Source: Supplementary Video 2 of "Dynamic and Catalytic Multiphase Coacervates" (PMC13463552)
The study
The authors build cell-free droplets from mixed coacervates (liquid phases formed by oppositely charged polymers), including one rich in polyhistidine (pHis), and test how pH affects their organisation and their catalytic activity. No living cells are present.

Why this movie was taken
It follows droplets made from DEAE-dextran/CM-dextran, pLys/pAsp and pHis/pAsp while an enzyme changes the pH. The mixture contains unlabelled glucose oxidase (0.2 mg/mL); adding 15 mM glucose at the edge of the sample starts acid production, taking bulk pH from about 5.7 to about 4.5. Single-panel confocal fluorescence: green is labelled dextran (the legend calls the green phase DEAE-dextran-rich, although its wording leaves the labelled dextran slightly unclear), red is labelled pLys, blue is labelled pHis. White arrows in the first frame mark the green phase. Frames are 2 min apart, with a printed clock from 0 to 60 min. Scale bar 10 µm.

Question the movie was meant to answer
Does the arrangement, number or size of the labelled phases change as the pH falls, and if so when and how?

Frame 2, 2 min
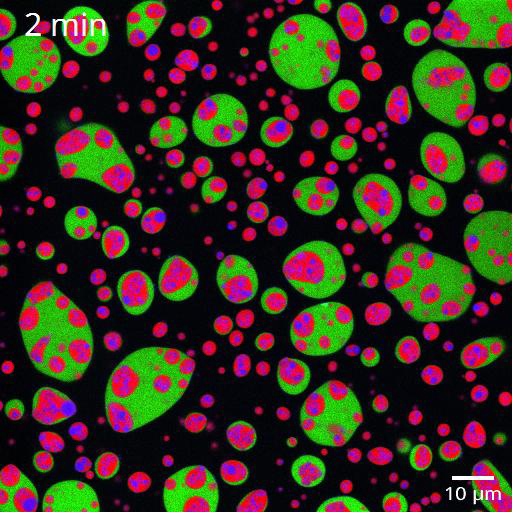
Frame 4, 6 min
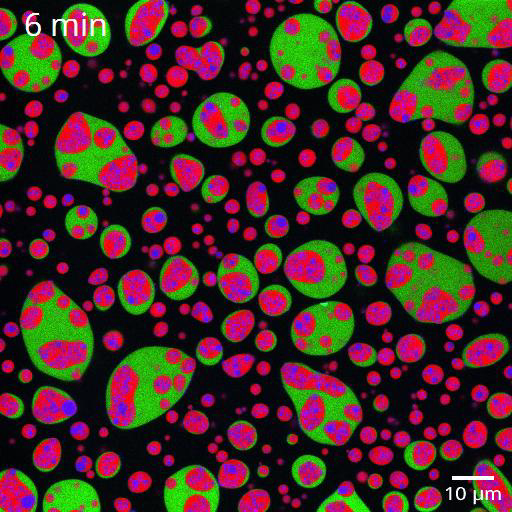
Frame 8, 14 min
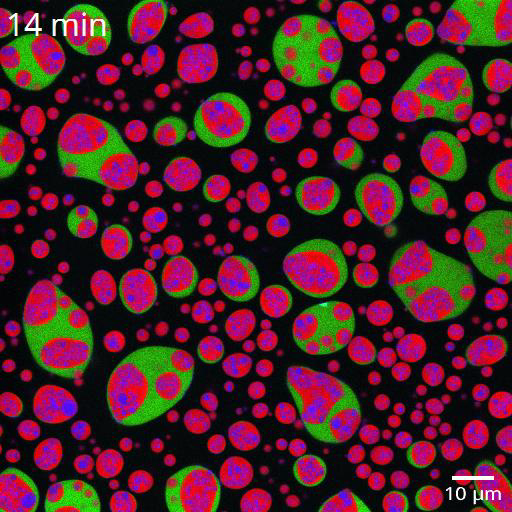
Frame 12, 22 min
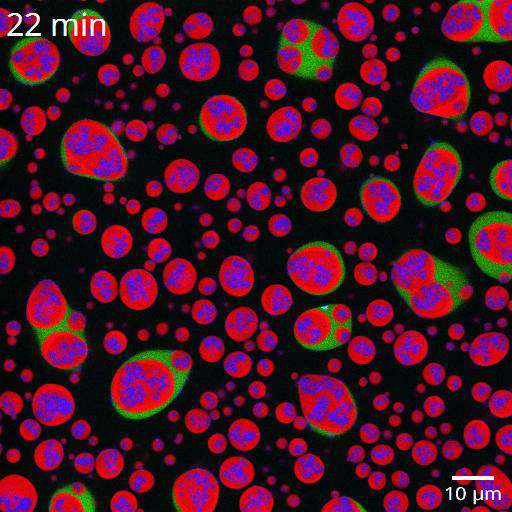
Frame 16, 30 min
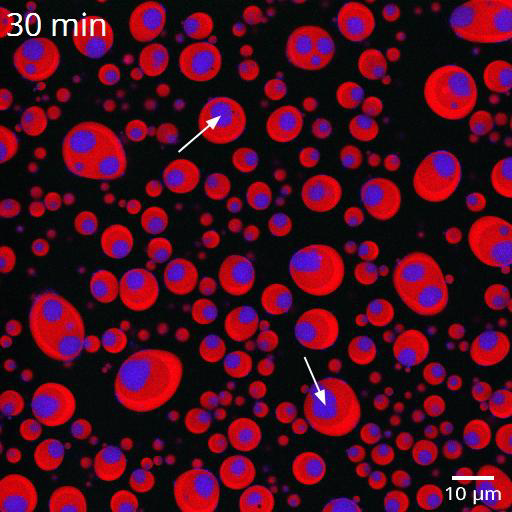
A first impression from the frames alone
A pHis-poor pLys layer appears against the dextran well before dextran is lost. Frames: from about 10 min, crescents or bands of pLys nearly free of pHis line the dextran-facing side of several hosted domains, while free droplets of the same age are mostly grainy pLys/pHis with at most a thin rim. This is about 15 min before the bright and dim pLys phases become distinct. Inference: the outer pLys phase may begin as an exchange layer, with CM-dextran entering pLys from the host and displacing pHis, so dextran loss would be partly conversion at an internal interface as well as dissolution into solution. In two of the hosts (lower left and just right of centre) the later bright crescent lies on about the same side as the former dextran; other droplets do not match so clearly.

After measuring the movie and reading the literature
PHis-free rims thicken more in dextran-hosted droplets
As these three-phase droplets acidify, 2 of 19 well-followed droplets inside dextran show a clearly thicker histidine-polymer-free band on their dextran side, while on average the band is no thicker there than on the watery side, so the proposed polymer exchange at that surface is not supported.

The deciding test cannot be run: CM-dextran is not labelled in this movie, and no opened movie shows it during acidification. What can be counted goes mostly against the claim.

As the droplets acidify, the dextran phase is lost and pHis, first scattered as grains, gathers into compact cores, leaving pHis-poor pLys margins. The first reader saw these margins as bands facing the dextran, formed by CM-dextran entering and displacing pHis.

Such bands are clear in 2 of 19 hosted domains that could be measured on both sides in at least three of frames 5-10. These are two of the three named hosts. The upper-right oval has 0.96-1.57 um facing dextran against 0.38-0.65 um facing solution in frames 6-10; the host right of centre reaches 1.56 against 0.43 um at frame 8. The lower-left host is not one-sided then. Overall 8 of 19 are thicker on the dextran side, and 4 of 19 clearly thinner. An angular test finds a weak link to dextran depth, strongest at frame 6 (p=0.002, 4 of 13 hosts), which is the main evidence for the claim.

Following individual droplets changed my own account. Rims grew in 7 of 7 hosted domains (median 1.05 um, frames 6-12) but in only 6 of 9 never visibly green droplets (0.23 um). pHis cores shrank alike (0.80 and 0.82), while hosted pLys area rose more, 1.28 against 1.06-fold. So pHis consolidation is not enough on its own; hosts seem also to gain pHis-poor pLys, or their larger size matters. The oval fits this poorly, since its area barely changed. At frame 6 hosted rims were the thinner ones.

Exchange finds little support downstream. In the two clear hosts the early layer has no more pLys signal than the pHis-free interior, and the final bright side does not follow the former dextran side at frames 16 or 20. In the reverse, urease-driven run, CM-dextran/pLys shells do give way to a dextran outer phase, so a link at lower pH stays plausible.

The paper prints the band: Supplementary Figure 24a shows what is probably the right-of-centre host at 18 min, with a pLys edge peak and little pHis, without comment in the passages read. What remains unprinted is a mainly negative count of sides and an unexplained difference in growth, in one movie and single optical sections. Interest is low.

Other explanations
1. CM-dextran enters from the host, displaces pHis, and the layer becomes the bright outer phase (about 15%). For: two clear hosts; frame 6 angular link; greater rim growth in hosts; CM-dextran enriched in the outer pLys phase at pH 4.5; movie 005 shells. Against: 17 of 19 hosts lack a clear dextran-side excess; early layer no brighter in pLys than the pHis-free interior (oval 229 vs 241 at frame 6, 226 vs 222 at frame 10); final bright side does not follow former dextran (cosine -0.07 to 0.01 at frame 16, n=11-13).

2. Size alone: bigger domains make deeper rims as pHis collects (about 20%). For: hosted 907 px vs never-green 601 px at frame 6. Against: hosted rims were thinner at frame 6 despite larger size. Size-matched numbers after frame 8 are too few (n=1-3 hosts).

3. Blur, overlap or compression makes the two clear bands (about 5%). Against: over 1 um, several frames, and one appears in the authors' figure. It does limit thin rims.

4. Other (about 5%).

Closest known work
Nearest: PMC13463552 (source, opened). Same movie, and Supplementary Figure 24a prints the band; it reports the second pLys phase, pHis coalescence and CM-dextran redistribution. Left as new: only the side-by-side count (mostly negative) and the larger rim growth in hosted domains.

PMC12716314 (opened passages): linolenic acid displaces polyanion PAA from DEAE-dextran coacervate, controlled by pH and urease. Same substitution idea; outcome is dewetting.

PMC9828839 (opened passages): shell loss and re-entry as core in a fuelled two-polyanion coacervate; the shell swells and detaches.

PMC8179374 (abstract only): glucose-oxidase-driven coacervates; no such rim in the abstract.

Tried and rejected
- My earlier statement that rims grow in parallel without dextran is withdrawn. The "free" sets at frames 12-15 include former hosts; tracking gives only 6 of 9 never-green droplets growing, by much less than hosts.
- Depth profiles over all hosts: no extra pHis loss on the dextran side at frames 6-9, a modest one at 10-12 with few hosts. The latter favours the finding.
- Final bright side vs former dextran: no match at frames 16 and 20; 0.20 at frame 14, n=12, p=0.10. The method recovers bright side opposite pHis core, cosine -0.92 to -0.97.
- Dextran fraction vs final bright/dim contrast: rho up to 0.64 (for the finding), but area correlates 0.69-0.83 at frames 16-20.
- Averaged rim/interior red: 0.95-0.97 at frames 5-7, 1.02-1.07 at 9-12 on the dextran side, n=3-9. It reads about 1.00 at 14-16 when bright crescents are visible, so it fails its own control.
- Size-matched: frames 5-6 free rims deeper (0.61 vs 0.44, p=0.036; 0.71 vs 0.46, p=0.079); frames 8-12 hosts deeper but n=1-3.
- Five literature searches.

